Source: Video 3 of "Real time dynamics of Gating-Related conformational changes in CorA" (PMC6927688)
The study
The authors use HS-AFM to image single CorA channels in lipid membranes in real time and ask how their structure depends on Mg2+. CorA is a bacterial Mg2+ channel, known from crystal structures as a funnel-shaped pentamer about 11 nm long with large intracellular domains.

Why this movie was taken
It is part of the sample characterisation, in which different lipid mixtures were compared to find a preparation suited to following individual channels. No cells are filmed. Purified wild-type Thermotoga maritima CorA was reconstituted in DOPC/DOPE/DOPS (4:5:1) at a low lipid-to-protein ratio, adsorbed on mica in 10 mM Mg2+ and imaged in buffer at pH 6.0; no Mg2+ removal is mentioned for this movie. Single panel, top view. There is no fluorescent marker: colour is surface height, dark = low, bright = high, full range 20 nm. Scan size 200 nm, scale bar 50 nm, 1 scan per second; no clock is printed, and many frames in the file are repeats.

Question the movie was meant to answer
How is the surface covered in this preparation, how are the CorA molecules arranged, and do they or the membranes move over time?

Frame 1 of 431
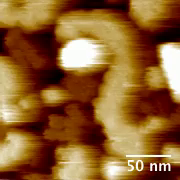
CorA lets Mg2+ enter bacteria down its electrochemical gradient. Five subunits form one pore through the membrane and a large funnel on the cytoplasmic side. From other work, Mg2+ bound between the funnel's subunits holds the channel closed, and losing it loosens the symmetric pentamer, so the channel senses the ion it carries. Here there is only purified channel and lipid on mica, adsorbed in 10 mM Mg2+ with no removal mentioned, so CorA is presumably mostly closed. The movie tests how channels and lipid share the surface and whether they move, not gating itself.

The membrane starts out broken into patches rather than continuous. Low, flat islands with lobed edges lie just above the deepest gaps, which are probably mica, and their modest height suits bare bilayer. A much taller, curved ribbon, roughly 30 nm wide or two to three channels across, and similar patches around it are probably membrane crowded with CorA, its funnels raising the surface. Small particles about 20 nm across could be single channels broadened by the tip, or small clusters. Two objects exceed the 20 nm height range, too tall for one CorA layer, so they may be vesicles, stacked membrane or aggregates. No individual pentamers are resolved within the ribbon, and one frame cannot show mobility.

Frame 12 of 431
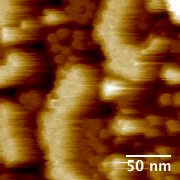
The low islands behave as loose assemblies of particles, while the tall ribbons hold their shape. The lobed island beside the first ribbon breaks up over successive scans into rounded units about 11-14 nm wide, with gaps opening between them and one unit sitting apart by the end. That width suits a single CorA pentamer slightly broadened by the tip, so I would revise my reading of these islands as bare bilayer: they may be clustered channels with little lipid between them. Small lipid patches remain possible, as no five-fold shape is resolved. A neighbouring island now shows a small central pit, perhaps a gap between its members.

The whole field has shifted together because the scan area moved, so that is not membrane flow. Relative to each other, the ribbons keep their outlines and spacing, and a tall patch seen only at its tip before proves to be a second ribbon. Probably tight packing or contact with the mica immobilises the ribbons, while weak lateral contacts let particles in the low islands rearrange, possibly nudged by the tip.

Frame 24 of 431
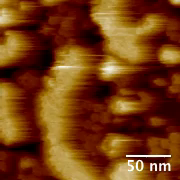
The low islands keep reshuffling while the tall ribbons stay put, so mobility here depends on how tightly material is packed. In the island above the second ribbon, the separated units regroup within a scan or two into a ring-like cluster around a small gap, then lose their sharp outlines in the latest scan. Units that can part and rejoin are probably held by weak, reversible lateral contacts, although tip pushing could also move them. Beside this ribbon's lower half, the low sheet now shows rounded units about 10 nm wide, and a similar cluster comes into view as the scan area moves. Both support clustered channels, without proving it.

The second ribbon's edge is less fixed than its body: a streaky notch gives way to a discrete, channel-sized bump that persists, probably a loosely held particle settling there. The slightly lower heights everywhere reflect an imaging offset, not membrane thinning. Nothing here indicates gating.

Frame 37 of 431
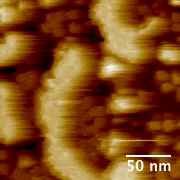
The low particles exchange partners within a few scans, which is the clearest evidence so far that they move individually. In the open area among the small tall patches, a lone unit gives way to a lobed clump, then to two or three units in a row. The clump near it loosens into separate rounded units, while the larger cluster below largely disperses, leaving a single unit. These units are about 13-15 nm wide, fitting one CorA pentamer broadened by the tip, though no subunits are resolved. At one scan per second, jumps between positions are too quick to follow a given particle.

Such free in-plane movement suggests that the smooth floor is a fluid bilayer carrying channels; particles sliding weakly bound on mica, or pushed by the tip, remain possible. The island above the second ribbon regains its separate units, so its earlier blurring was not a lasting merger. The ribbons and small tall patches hold position, probably jammed or firmly attached.

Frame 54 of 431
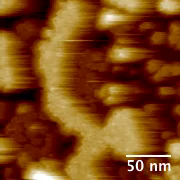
The tall, channel-crowded membrane now looks like a connected network rather than separate pieces. As the scan area moves along the second ribbon, the ribbon joins a broad, flat-topped patch and continues past the junction. Their edges were already close when the patch first came into view, so this is existing structure revealed, not a fusion. Ribbon and patch share nearly the same height, suggesting the same single-layer packing, though stacked membrane is not excluded. The ribbon's curve and even the bump on its edge persist, so that bump is held firmly, not loosely as I guessed earlier.

The low particles among the small tall patches keep moving: paired and grouped units blur together, separate and end as an elongated clump with other units nearby. Brief encounters between diffusing channels would explain this, although tip pushing would too. By contrast, the round island beside the ribbon, about 25 nm wide, barely changes, so low material is not all mobile; its confined site or firmer attachment probably restrains it.

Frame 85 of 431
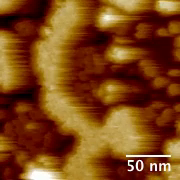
The mobile units assemble and come apart again, so their contacts must be short-lived. In the open area beside the small tall patches, two adjoining clumps become a chain, then break into several separate units about 15 nm wide. These regroup, separate and end as a short chain with lone units beside it. With the scan area nearly steady, fixed neighbours show that this is real relative movement. Crowded channels diffusing and colliding in a fluid bilayer would explain it; tip pushing is still possible, and units cannot be tracked reliably between scans.

These units stand roughly 4 nm below the ribbons, whose tops lie about 12-13 nm above the deepest gaps. That resembles the single CorA membranes in the study's POPC/POPG movie, so if the gaps reach mica, one layer is likelier than stacked membrane. In that movie the two faces differ in height by only about 1 nm, so facing the other way would not by itself make the mobile channels so much lower; the cause of the step stays open. In the ribbon's concave side, the even lower units blur and sharpen with little net movement, probably from weaker mobility or uneven tip contact. The ribbon network stays fixed.

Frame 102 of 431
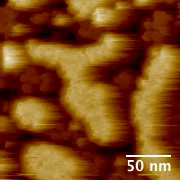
The tall membrane behaves more like a solid than a fluid. As the scan area moves, a branched piece with three arms comes into view and keeps its outline through successive scans. In a fluid patch free to change shape, edge tension would tend to pull in such arms, so tightly packed CorA or firm attachment to mica probably locks the shape. Rounded patches about 35 and 55 nm wide have similar flat tops, suggesting the same kind of packing, whether a single layer or stacked membrane. The second ribbon's free end is back in view and a low gap separates the ribbon from the branched piece, so the network I described earlier is only locally connected.

The low island on the ribbon's convex side loosens slightly: gaps open between its units while a taller spot inside stays put. Weak contacts between channels would allow this, though tip pushing could contribute. The round island, now seen between ribbon and branched piece, remains in place, supporting local confinement or firmer attachment.

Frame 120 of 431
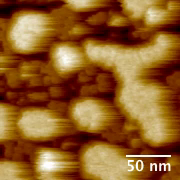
The low units move even when hemmed in by tall membrane, so immobility belongs to the tall pieces rather than to crowding in general. In the pocket between the branched piece and its rounded neighbour, a ring-like cluster changes shape, smears into rows and later shows blocky units in a new arrangement. As the scan area moves, a larger field of similar units comes into view between rounded patches. Many have flat, cut-off edges along the scan direction, probably because they shift while being imaged. The tip crosses one unit in well under 0.1 s, so some displacements may be that fast, whether from diffusion or tip pushing.

The branched piece keeps its outline, and a faint seam across one arm stays put. It may mark where two packed CorA domains meet without merging, as expected of a solid-like array. The round island still holds position. The overall height rise is mainly an imaging offset.

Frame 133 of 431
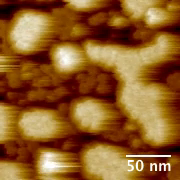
With the scan area steady, the low units rearrange within the same pockets between motionless tall patches. In the open field, separate blocks join into a branching clump, then end as irregular rows. Beside the branched piece, several units link into a lobed cluster and then settle as two adjoining clumps. The covered area changes little, so the units probably swap neighbours rather than leave the surface, fitting short-lived contacts between channels confined by tall barriers; tip pushing remains possible.

In the narrow gap between the oval and round patches, low material about 20 nm wide gives way to one unit about 12 nm wide that then stays. A pair losing one channel would explain this, though motion during the scan could have stretched a single unit.

Not all low material is mobile: two small bumps beside the branched piece's lower arm hold position, perhaps anchored to its edge or the mica. The tall patches keep their outlines, supporting a jammed or firmly attached state.

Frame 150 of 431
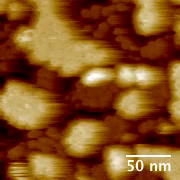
The tall membrane remains locked while low clusters between its pieces rearrange, so packing still appears to set mobility. The scan area moves onto a larger branched patch, whose edge facing the other pieces is scalloped in steps of roughly 10 nm. CorA is about 11 nm wide, so these may be boundary channels of a packed array, although scan-line jitter can also cut edges. A smaller patch looks slanted once, then round; that was probably distortion while the scan area moved, not membrane flow.

In the gap between the branched patch and its faceted neighbour, a lobed cluster about 25 nm wide, with a small central pit, becomes a blockier island. It is too broad for one pentamer; a few channels around a gap could have shifted, or been pushed by the tip. By contrast, a smooth low island beneath the tallest objects largely keeps its outline. It may be tightly packed channels or bare lipid, so low material can also be stable in open view, without tight confinement.

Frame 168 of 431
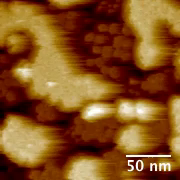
The low units are still swapping neighbours, and in the open field between the branched patch and the tall piece facing it they separate more clearly than before. Elongated clumps give way to rounded units, then a lobed chain, and end as a loose group of blocky units. Many are about 11-13 nm wide, close to one CorA pentamer, so short-lived contacts between single channels remain the best explanation, with tip pushing possible. Farther into this field, dots only about 5-6 nm wide appear. They are too small for whole pentamers seen face-on; they may be parts of channels or other small particles.

The low island beneath the tallest objects now shows grainy texture and scalloped edges while holding its place, which favours packed channels over the bare lipid I left open.

The tall pieces stay locked: the branched patch keeps its stepped edge, and the newly exposed hooked arms are existing structure. Bright spots on its top change between scans, perhaps loosely adsorbed particles or tip noise. The faceted patch's brief squashing is scan distortion.

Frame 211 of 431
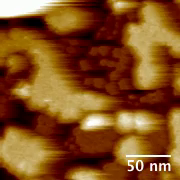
The low units keep exchanging neighbours in the open field between the branched patch and the hooked piece, with no sign of settling into an array. Blocky groups link into a compact, branching cluster, separate into lone units and pairs, and end as scattered units plus a chain near the hooked arm. This still fits CorA channels making brief contacts in a fluid bilayer, although the tip could be pushing them.

At this field's edge, a lone bump about 11 nm wide stays beside a low island roughly 28 nm wide through the whole interval. That bump is one channel's size and not tightly hemmed in, so probably it is anchored to the mica or a surface defect.

The tall pieces stay locked. One bright spot on the branched patch largely keeps its place, so I would correct my loose-particle reading: it is probably a firmly held protrusion. The patch's final squashing is scan distortion. The object above 20 nm was exposed as the scan area moved, and is probably a vesicle or aggregate.

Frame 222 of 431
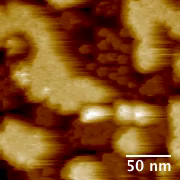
The low units keep making and breaking contacts in the open field between the branched patch and the hooked piece. Scattered units join into a branching, gapped network, then end as short rows with lone units nearest the branched patch. Channels colliding briefly in a fluid bilayer would still explain this, but the rows lie along the scan lines, so motion during imaging or tip pushing may shape them. The lone bump beside the neighbouring low island stays put even as the group ends in a chain reaching close to it, supporting anchoring.

The island beneath the tallest objects keeps its body in place, with small lobes and gaps along one side much as in the preceding scans. I would therefore read that side as loosely packed rather than newly fraying: edge channels, with fewer neighbours, are probably held more weakly than those in the interior.

The tall pieces remain locked. The hooked arm's apparent height recovery follows the very tall object leaving view, so it is probably a height-levelling effect.

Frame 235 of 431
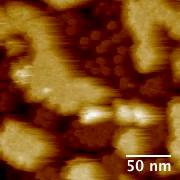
The low units loosen from a network into mostly separate particles, showing that the rows in the open field were temporary contacts. The gapped network first breaks into rounded units on the hooked-arm side, while a chain still lies along the branched patch. That chain then splits too, leaving singles, pairs and short clumps. The clearest singles are about 10-11 nm wide, matching one CorA pentamer and strengthening the reading that these are individual channels, though no subunits are resolved.

The units also spread into the gap beside the branched patch, well across the scan lines. Simple dragging along those lines would not easily produce this, so diffusion in a fluid bilayer gains support, although other tip disturbance is possible. Dispersal argues against strong attraction between these channels.

The small bump beside the neighbouring island stays put with a channel-sized unit now next to it, again suggesting anchoring. The tall pieces remain locked; the slight overall dimming is probably a height offset.

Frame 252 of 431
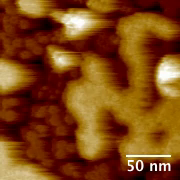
The low units in the open field, after separating, clump together again, so their dispersal was one fluctuation rather than a trend. They first gather into small clusters, loosen, and end as short chains and larger clumps between the branched patch and the hooked arm, with some units still distinct. Similar units about 10-12 nm wide fill a newly exposed pocket, so this loose arrangement is not special to one site. Weak, reversible contacts between CorA channels still fit best, with tip pushing possible.

The island along the branched patch's scalloped edge again shows lobes around a small pit, probably a few channels around a gap. Dots about 6 nm wide lie deeper in the open field, much as seen earlier, so they are probably real small particles.

As the scan area jumps, the hooked arm proves to belong to a wide, branched sheet with an enclosed gap. This is existing structure exposed, and the arm keeps its rounded end, so the tall membrane still appears locked.

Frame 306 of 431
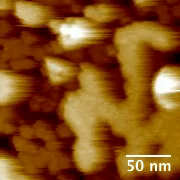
The low units in the pocket beside the small tall patches switch from separate particles to near-continuous sheets and partly back, so their packing there is reversible too. Rounded units about 10-12 nm wide give way to slabs with few visible boundaries; these open into blocks, close up again and end as a sheet with an elongated piece, more than one channel long, lying apart. In the open field, clumps become rows, then a ring of lobes around a pit about 15 nm wide. CorA channels crowding and separating through weak contacts would explain both, with tip pushing possible.

Some of the apparent merging may be a blunter tip: the 6 nm dots now look like larger lobes, and the enclosed gap in the tall sheet looks smaller and shallower. I therefore would not read the slabs as true fusion or the gap as filling in, and the dots' earlier size is less secure. The tall sheet keeps its branched outline while the whole view drifts, so it still appears locked.

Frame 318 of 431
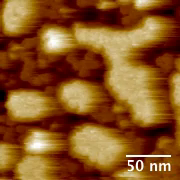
The tall membrane keeps its shape over a long stretch, while the low units around it do not settle. After two jumps of the scan area, the view shows a three-armed tall piece with a roughly 35 nm round patch and a larger, roughly 55 nm patch nearby. Two small bumps lie beside its lower arm and a round low island sits on the opposite side. This combination matches the site last seen around frame 132, and the tall outlines overlay by about 86%, so it is almost certainly the same place about half a minute later, if no scans were cut out. Both outline and bumps have lasted, supporting tight CorA packing or firm attachment to mica, with the bumps and island anchored.

Before the second jump, the enclosed gap in the wide tall sheet was still open, about 5 nm deep, so it had not filled in. Beside that sheet, the ring of low lobes had opened into separate blocks. In the pocket by the three-armed piece, lobed clusters and bent chains persist instead of an ordered array, fitting weak, reversible contacts between channels, although tip pushing remains possible.

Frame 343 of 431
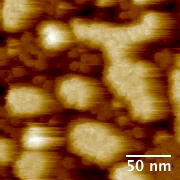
The low units in the pocket beside the three-armed piece break contacts and make new ones nearby, so neither separation nor clustering wins. The bent chain splits into small separate units, and a ring-like group about 30 nm across, with a central pit, ends up near where the chain lay. Meanwhile, the lobed clump closest to the arm tightens, loosens, and finally opens into blocks and rounded units about 12-15 nm wide. Each ring is far wider than one 11 nm pentamer, so the pit is not the CorA pore; probably it is a gap between several channels. Similar rings formed and dissolved at other sites, suggesting chance packing through weak contacts rather than a stable complex, with tip pushing still possible.

The tall pieces, round low island and two bumps by the lower arm keep their relative positions. These units therefore really move against a fixed background, and the bumps remain probably anchored despite the mobility nearby.

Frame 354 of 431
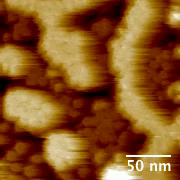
The tall membrane has kept not only its shapes but its arrangement, as expected of a packed, firmly attached array. As the scan area moves, a long curved ribbon comes into view beside the three-armed piece, with the round low island between them and a broad patch joined to its far end. This is the second ribbon: its outline and its neighbours overlay those seen about 43 scans earlier by roughly 90%, nearly as well as successive scans do. The site match is therefore well supported, and the other tall pieces entering view are existing structure.

The low island on the ribbon's convex side persists too, with the taller spot described earlier still at its margin. Its lobed border becomes more scalloped, with small gaps, while its interior remains nearly continuous. Channels at the border have fewer neighbours and probably exchange more easily, though tip pushing could loosen them. Beside the oval patch, rounded units about 10-12 nm wide shift and partly blur together, whereas the two bumps by the lower arm stay put. Mobility is therefore still local, against a background that barely changes.

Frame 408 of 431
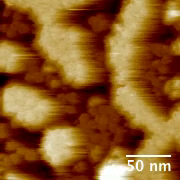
The long ribbon shows the first local change in its body. A narrow groove, about 2-3 nm deep, appears across the ribbon's narrowest part at frame 402, where the preceding scans showed only notched edges, and is still there at frame 408. Two packed domains may be parting along a weak line there, or a strip of channels may have been lost. Because the groove follows the scan direction and comes just after bright streaks on the ribbon, tip damage is also possible. The ribbon's two halves do not move apart.

The low units in the pocket below the oval patch keep trading contacts without building anything lasting. Rounded units about 11-13 nm wide draw together into a compact clump, a blocky unit stands apart, and they end as a bent chain across the pocket. The neighbouring tall patches stay still, so this is real relative movement, best explained by CorA channels meeting and parting through weak contacts.

The island on the ribbon's convex side changes more subtly: small pits open and shift between its units, inside as well as at the border, while the island keeps its place. I would therefore soften my split between mobile edge and stable interior. The other tall pieces, the round island and the two bumps stay locked.

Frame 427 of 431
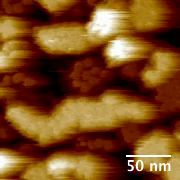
The low units again pass between open and compact arrangements, now at a site exposed by another jump of the scan area. Between a long bent ribbon and two objects above the 20 nm range, units about 10-11 nm wide first lie apart, with a broad gap between two groups. They then draw together into a cluster about 40 nm across, still crossed by narrow gaps, while the ribbon and nearby patches keep their outlines. This fits CorA channels meeting through weak contacts, though tip pushing remains possible.

The units sit on a faint, slightly raised area bounded by deeper gaps. That area is probably a small lipid bilayer patch on mica, which would let channels slide yet keep them together; a height-levelling shadow or blur from fast-moving units could look similar. I would therefore limit my fluid-bilayer floor to such patches, not the deepest gaps.

Before the jump, the pocket by the oval patch only blurred into a smoother clump. The groove across the second ribbon was still present, so it had lasted at least three scans, and the ribbon still kept its curve. Apart from that groove, the tall membrane stays locked at both sites.

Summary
CorA's five subunits form a Mg2+ pore with a large cytoplasmic funnel; other work links Mg2+ between subunits to a symmetric closed state (PMC8865849). With 10 mM Mg2+ and no removal mentioned, the channels were presumably mostly closed, and nothing here reports gating. The file holds 72 scans, each shown for six frames, so it covers about 72 s if no scans were cut at the jumps.

Tall ribbons and patches, probably packed with CorA, shared the surface with low islands from frame 1. By frames 12-37, the low material had resolved into rounded units, often 10-15 nm wide, that parted and regrouped. This continued in the open areas (frames 85-252), in pockets (frames 120-133, 306-408) and at the last site (frame 427), with no lasting order. Tall pieces kept their outlines; structures that appeared came from scan-area jumps. The second ribbon left view after frame 119 and the three-armed piece after about frame 150; both were back at frames 318-354, overlaying their earlier outlines by about 86-90%. One exception came late: a groove 2-3 nm deep crossed the ribbon's neck at frames 402-414. Short-lived contacts between mobile channels, beside tightly packed or firmly attached membrane, fit best; tip pushing remains possible, since scanning can break weak contacts in other systems (PMC7496922).

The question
The movie answers partly. It is clear about coverage: tall, branched patches, lower islands, deeper gaps and a few objects above 20 nm cover the surface unevenly (frames 1, 85, 168, 306). It is also clear that tall pieces hold position (frames 102-150, 318-408) while many low units rearrange against them within a second or two (frames 85, 120-133, 235-252, 343, 427). Some low islands and bumps stay put.

Molecular arrangement is less certain. The low units match CorA's width and form loose, disordered clusters, and the study's POPC/POPG movie shows similar restless units on the intracellular face. However, no five-fold shape is resolved. The tall tops keep the same fine texture from scan to scan but show no clear lattice, so packing inside them is inferred. Individual units cannot be followed between scans, so diffusion is not measured.

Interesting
1. Mobility goes with height. Low units, roughly 4-6 nm below the tall tops, rearrange even in tight pockets, while tall pieces do not (frames 120-133). The tall tops stand about 12-13 nm above the deepest gaps, which suits one CorA layer if those gaps reach mica. Both faces of CorA membrane have nearly equal heights in the study's POPC/POPG movie, so orientation alone is a weak explanation; layering or mica contact may matter. I am confident of the difference, not its cause. Calibrated height profiles, side-specific antibodies and different supports would test it.

2. Low units form rings around a central pit, then reopen (frames 24, 306-318, 343). At about 30 nm across, such rings are too wide for one pentamer. Chance packing is likely; weak preferred contacts are possible. Confidence is moderate that these are several channels. Faster scans at several forces and scan angles, compared with simulated random packing, would test both contacts and tip pushing.

3. The branched tall membrane did not round up, one edge had roughly 10 nm steps (frame 150), and the ribbon's groove stayed narrow (frames 402-414) rather than healing or widening. CorA packing may make membrane solid-like and able to crack, though mica could pin it and the tip could have cut it. Confidence is moderate for rigidity, low for its cause. Varying protein density, support and force, and removing Mg2+, would help separate these.

